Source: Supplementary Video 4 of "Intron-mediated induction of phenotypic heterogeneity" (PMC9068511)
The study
The authors grow budding yeast under osmotic stress (lithium chloride, LiCl) and starvation, and test what an intron in the 5′ untranslated region of RPS22B, a small ribosomal subunit protein gene, does to protein levels and to the fate of single cells.

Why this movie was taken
It is one example field of the control strain, which keeps the intron, for comparison with a strain lacking it. Rps22B is tagged with GFP (green). Cytoplasmic mCherry (red) is made constitutively and serves as a cell integrity marker, because cells lose it after lysis. Cell outlines are also visible. Cells sit in a microfluidic chamber flushed in turn with rich medium (YPD), YPD with LiCl, starvation medium (6 h in PBS) and YPD again; the label at top left gives time and medium. Single panel, 100× oil objective, 30 °C. The printed clock runs from 0 to 24 h over 145 frames, so about 10 min per frame (Methods state imaging every 5 min). Scale bar 10 µm.

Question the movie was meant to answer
How do Rps22B–GFP signal, cell integrity and growth of individual control cells behave across the medium changes, and do cells differ from one another?

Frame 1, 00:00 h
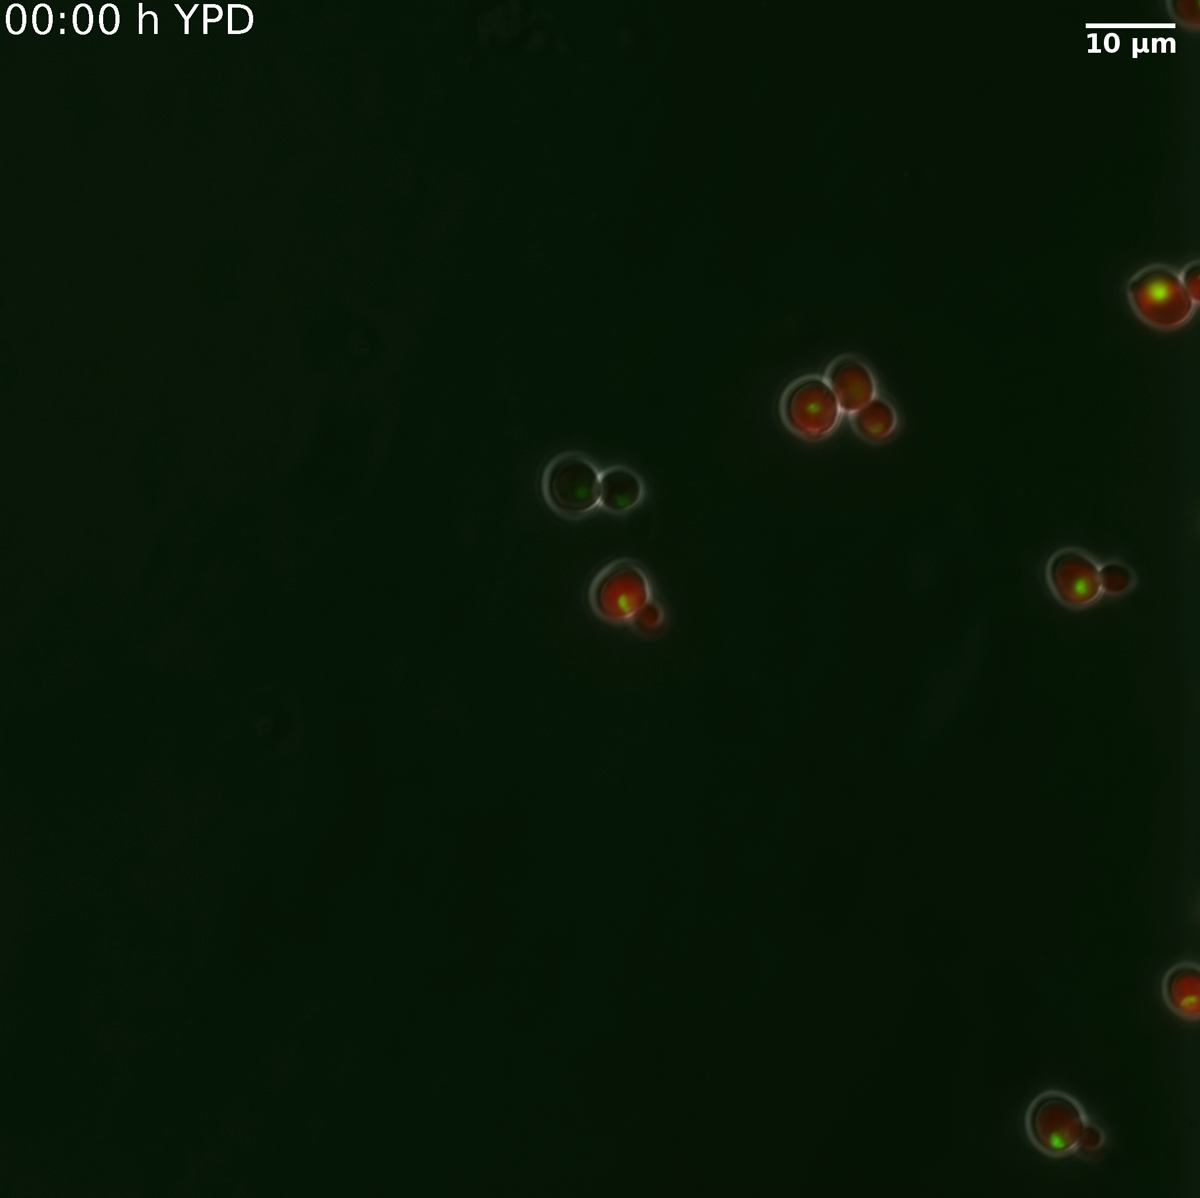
These are budding yeast, which grow by pushing a daughter out of the mother and must keep making ribosomes to do so. Small-subunit proteins such as Rps22B are made in the cytoplasm, imported and assembled with rRNA in the nucleolus, then exported as pre-40S particles. A near-identical protein comes from the paralog RPS22A, so Rps22B–GFP reports just one of two sources. In other work, the RPS22B 5′ UTR intron carries a hairpin cut by the RNase III Rnt1, a route to lower expression. This strain keeps that intron; LiCl, starvation and refeeding will test how it adjusts Rps22B and survives.

In YPD now, most cells are intact and appear to be proliferating: they retain cytoplasmic mCherry and carry buds from tiny to nearly mother-sized, so they are at different cell-cycle stages. Rps22B–GFP gathers in one compact spot per mother, absent from the smallest buds, probably the nucleolus before nuclear division, though there is no nuclear marker and tagged protein may be exported poorly. The spot's brightness already differs between cells. One mother–bud pair has almost no mCherry but keeps faint GFP and a clear outline; it may have lysed or simply not express the marker, and later growth would distinguish these.

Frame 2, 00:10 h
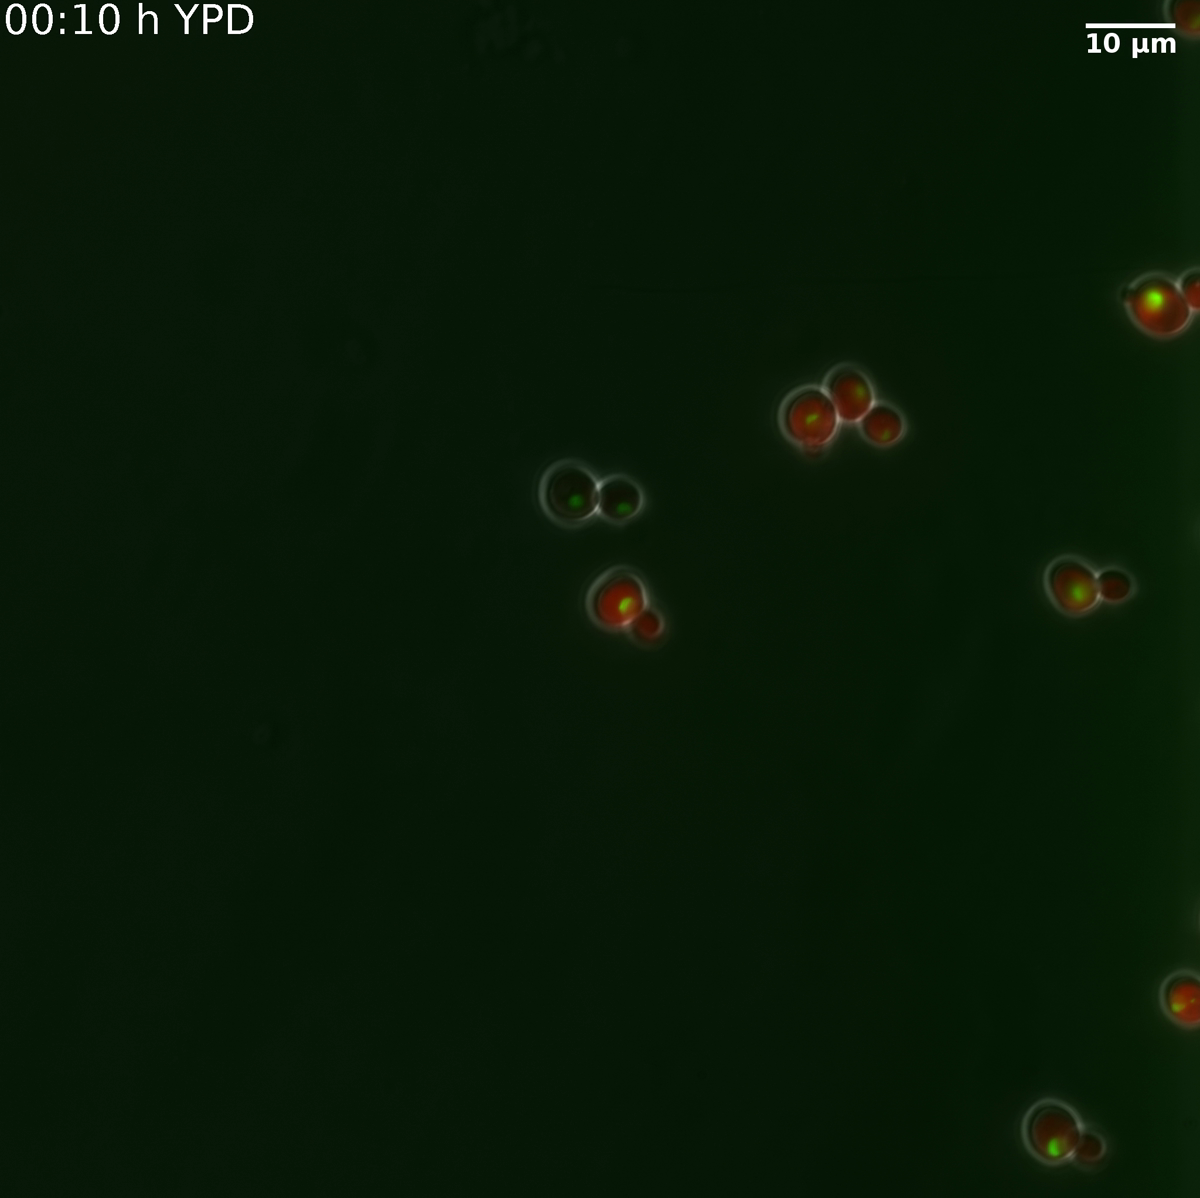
The cells are still growing in YPD, and the budding cycle is advancing. The large mother in the group of three has started a new bud, seen as a tiny mCherry-containing bulge on its free side. A similar small bump on the brightest Rps22B–GFP cell may be another bud. Small buds on other mothers look slightly larger. In budding yeast, commitment at Start lets Cdc42 polarize actin and deliver secretory vesicles to one site, so the bud enlarges while the mother changes little; that machinery is not labelled here.

Rps22B–GFP stays in one compact spot per mother and is still not evident in the small buds, as expected if these cells have not yet divided their nuclei. The spots' small changes in shape and sharpness could come from nuclear movement or focus, so they do not show altered expression.

The mCherry-poor pair keeps a distinct GFP spot in each cell, which makes lysis less likely, but neither cell has visibly grown.

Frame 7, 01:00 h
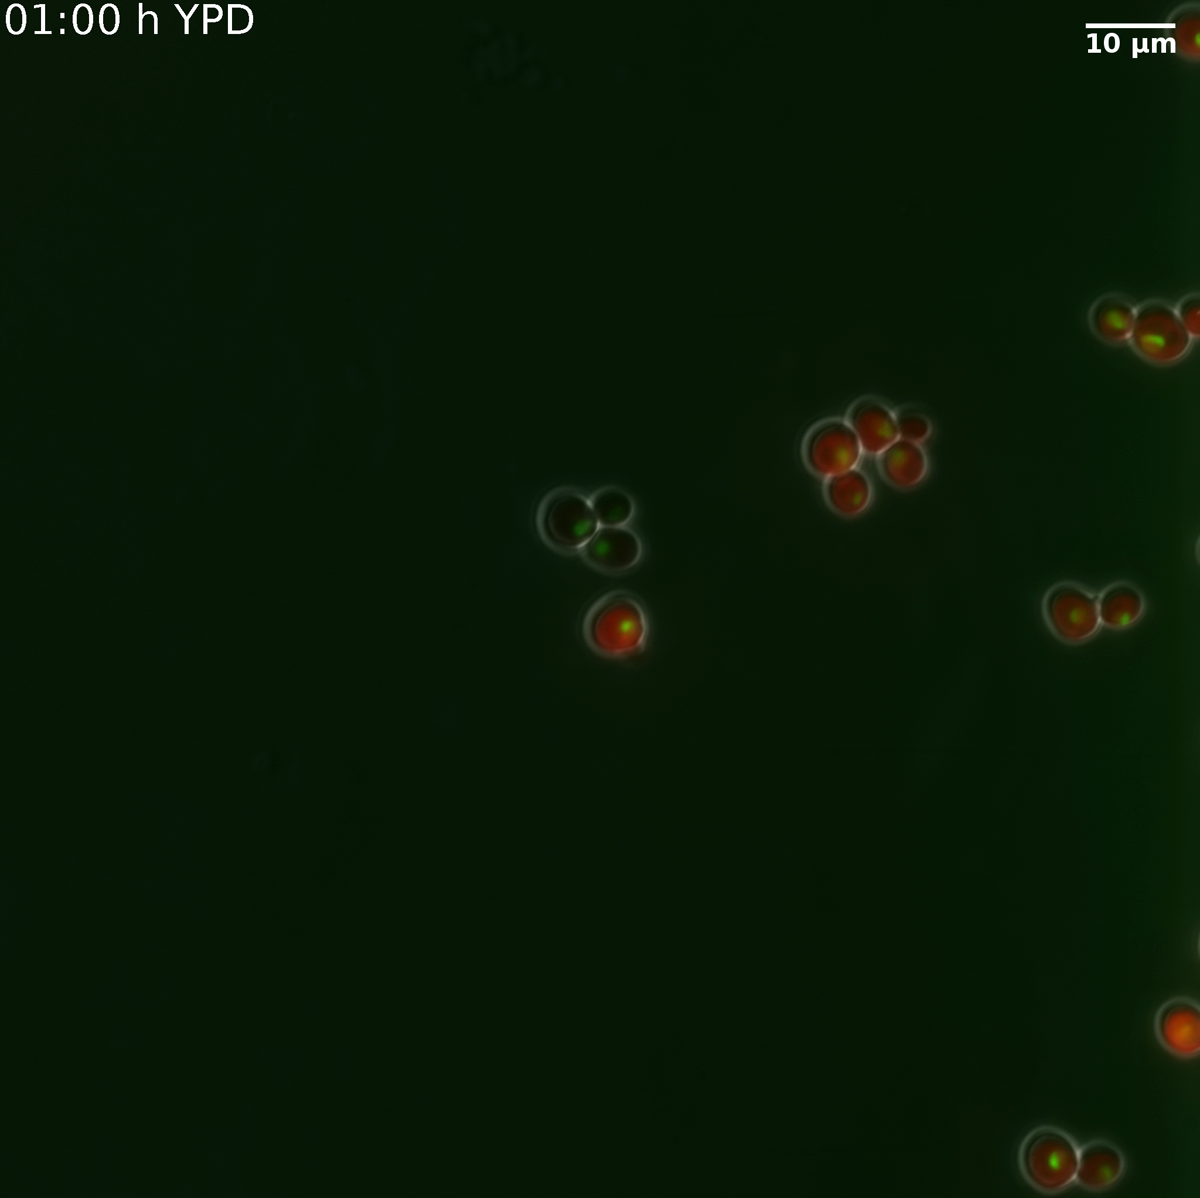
The yeast are passing through mitosis in YPD, and mothers are handing part of their Rps22B–GFP compartment to their daughters. In the pair nearest the right side of the group, the GFP spot stretched toward the bud neck by 00:20 and lay in both cells by 00:30. The bright cell at the field's edge took its bud from a tiny bump to a GFP-containing daughter by 01:00. Buds filling with mCherry but gaining a spot only when large supports a nucleolar location: the nucleolus is inherited as rDNA segregates, late in anaphase in other work. Dimmer mother spots after division probably reflect this sharing, rather than reduced synthesis.

Growth is rapid: the group of three now has two new buds, the larger with a faint spot. The mCherry-poor pair has also grown a bud since about 00:30, so these cells are alive, and here missing mCherry does not mean lysis. One separated daughter has left the field, probably washed away by the flow.

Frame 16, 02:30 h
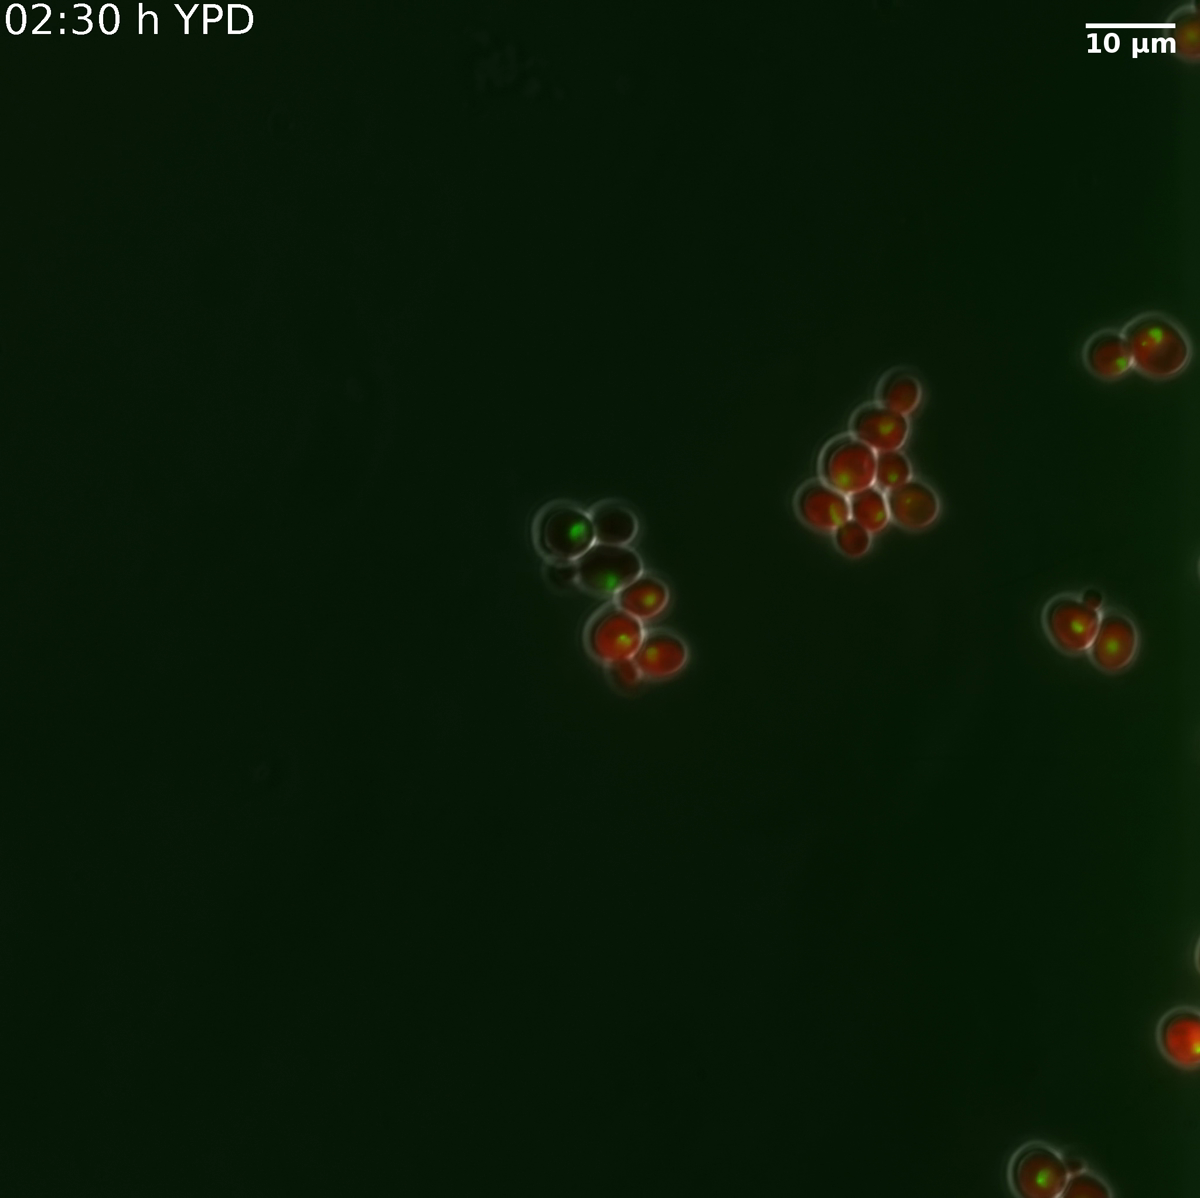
The yeast are now completing cycle after cycle, which sets the unstressed baseline. In the pair to the right of the group, the mother has a new bud by 01:20, stretches its Rps22B–GFP compartment at 01:40, and the bud carries its own spot by 02:00. That daughter is gone by 02:30, and the mother already has another bud, about 60–70 min after the last. The mother's older daughter enlarges but has not budded, as expected if newborn yeast need a longer G1 to reach the size for Start.

The mCherry-poor cells are also proliferating: the large one has lost its spotted daughter and grown a replacement bud with no spot yet, while its neighbour starts a tiny one. Flow removes daughters and apparently brings cells in, such as one that appears full-sized beside them at 01:40, so cell counts understate division. Spots stay compact, with no lasting rise or fall in Rps22B–GFP, and no tracked cell abruptly loses mCherry.

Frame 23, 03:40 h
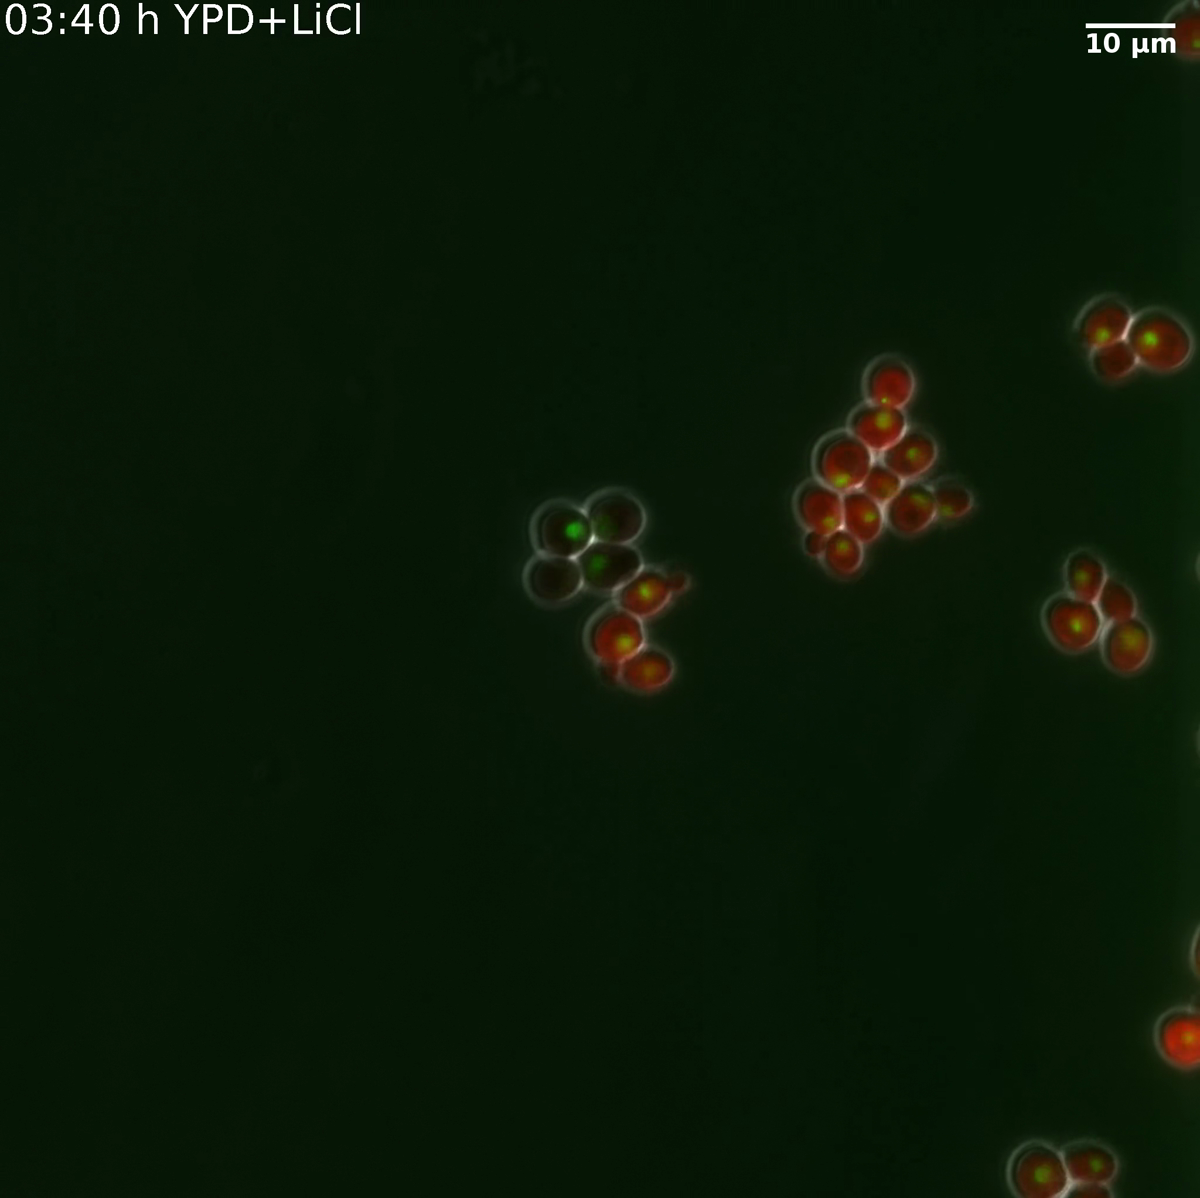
The yeast keep growing and dividing for at least 40 min after the label switches to LiCl at 03:00. In the pair right of the group, the mother's bud grows from a small knob to a daughter with its own Rps22B–GFP spot by 03:20. The older daughter apparently buds at about 02:50–03:00, some 2.5 h after receiving its spot, which supports the longer newborn G1. New buds appear on several other cells around 03:20; one in the group enlarges quickly and shows GFP by 03:40. The mCherry-poor cells' buds also enlarge.

In other work, 200 mM LiCl activates Hog1, shrinks yeast and slows growth, whereas 50 mM leaves growth unaffected (PMC8953283); lithium also inhibits Hal2, disturbing RNA processing. No shrinkage or pause in growth is evident here. A small step in the medium's background between 03:00 and 03:10 suggests that LiCl has probably arrived, so the dose may be mild, or a brief shrinkage may have recovered between frames.

Rps22B–GFP remains in compact spots without a consistent change, which says little about synthesis because existing protein can persist. mCherry-positive cells retain their marker.

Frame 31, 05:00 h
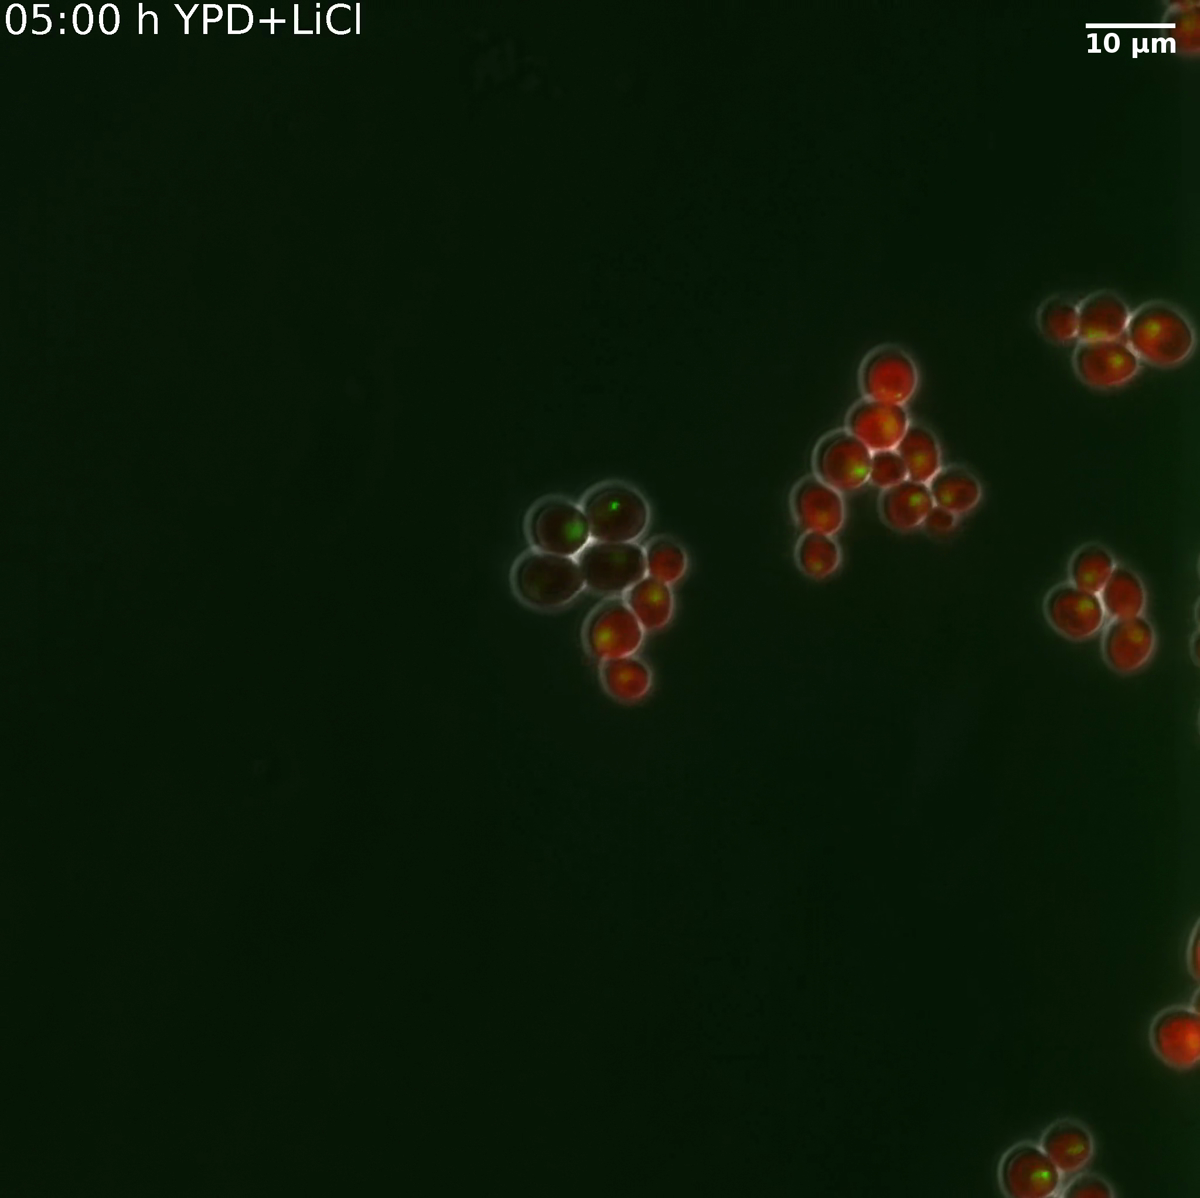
The yeast keep completing division cycles two hours after the label changed to LiCl, but some are slowing and Rps22B–GFP is starting to fall. The mother in the group right of the main cluster lost its daughter and had a new bud by 04:10, roughly 100 min after its previous one, against about 70 min in YPD. By 05:00 that bud carries Rps22B–GFP. The bud of the neighbouring older daughter, begun at about 02:50, is nearly mother-sized yet still has no distinct spot, whereas YPD buds gained one within about 50 min. Its nuclear division may be delayed; lithium could do this through osmotic or Hal2-related stress.

Responses differ between cells. In the main cluster, one mother finishes a daughter with a spot and starts another bud by 04:50, while the two uppermost cells remain unbudded. The mCherry-poor cells enlarge without clear new buds.

Across the field, spot signal per cell area is about 30% lower than at 03:30, while mCherry is unchanged, so this is not general dimming. Lower synthesis or dilution by growth could explain it; focus still makes single spots flicker. Two cluster cells vanish between 04:30 and 04:50, probably washed away, since neither first lost mCherry.

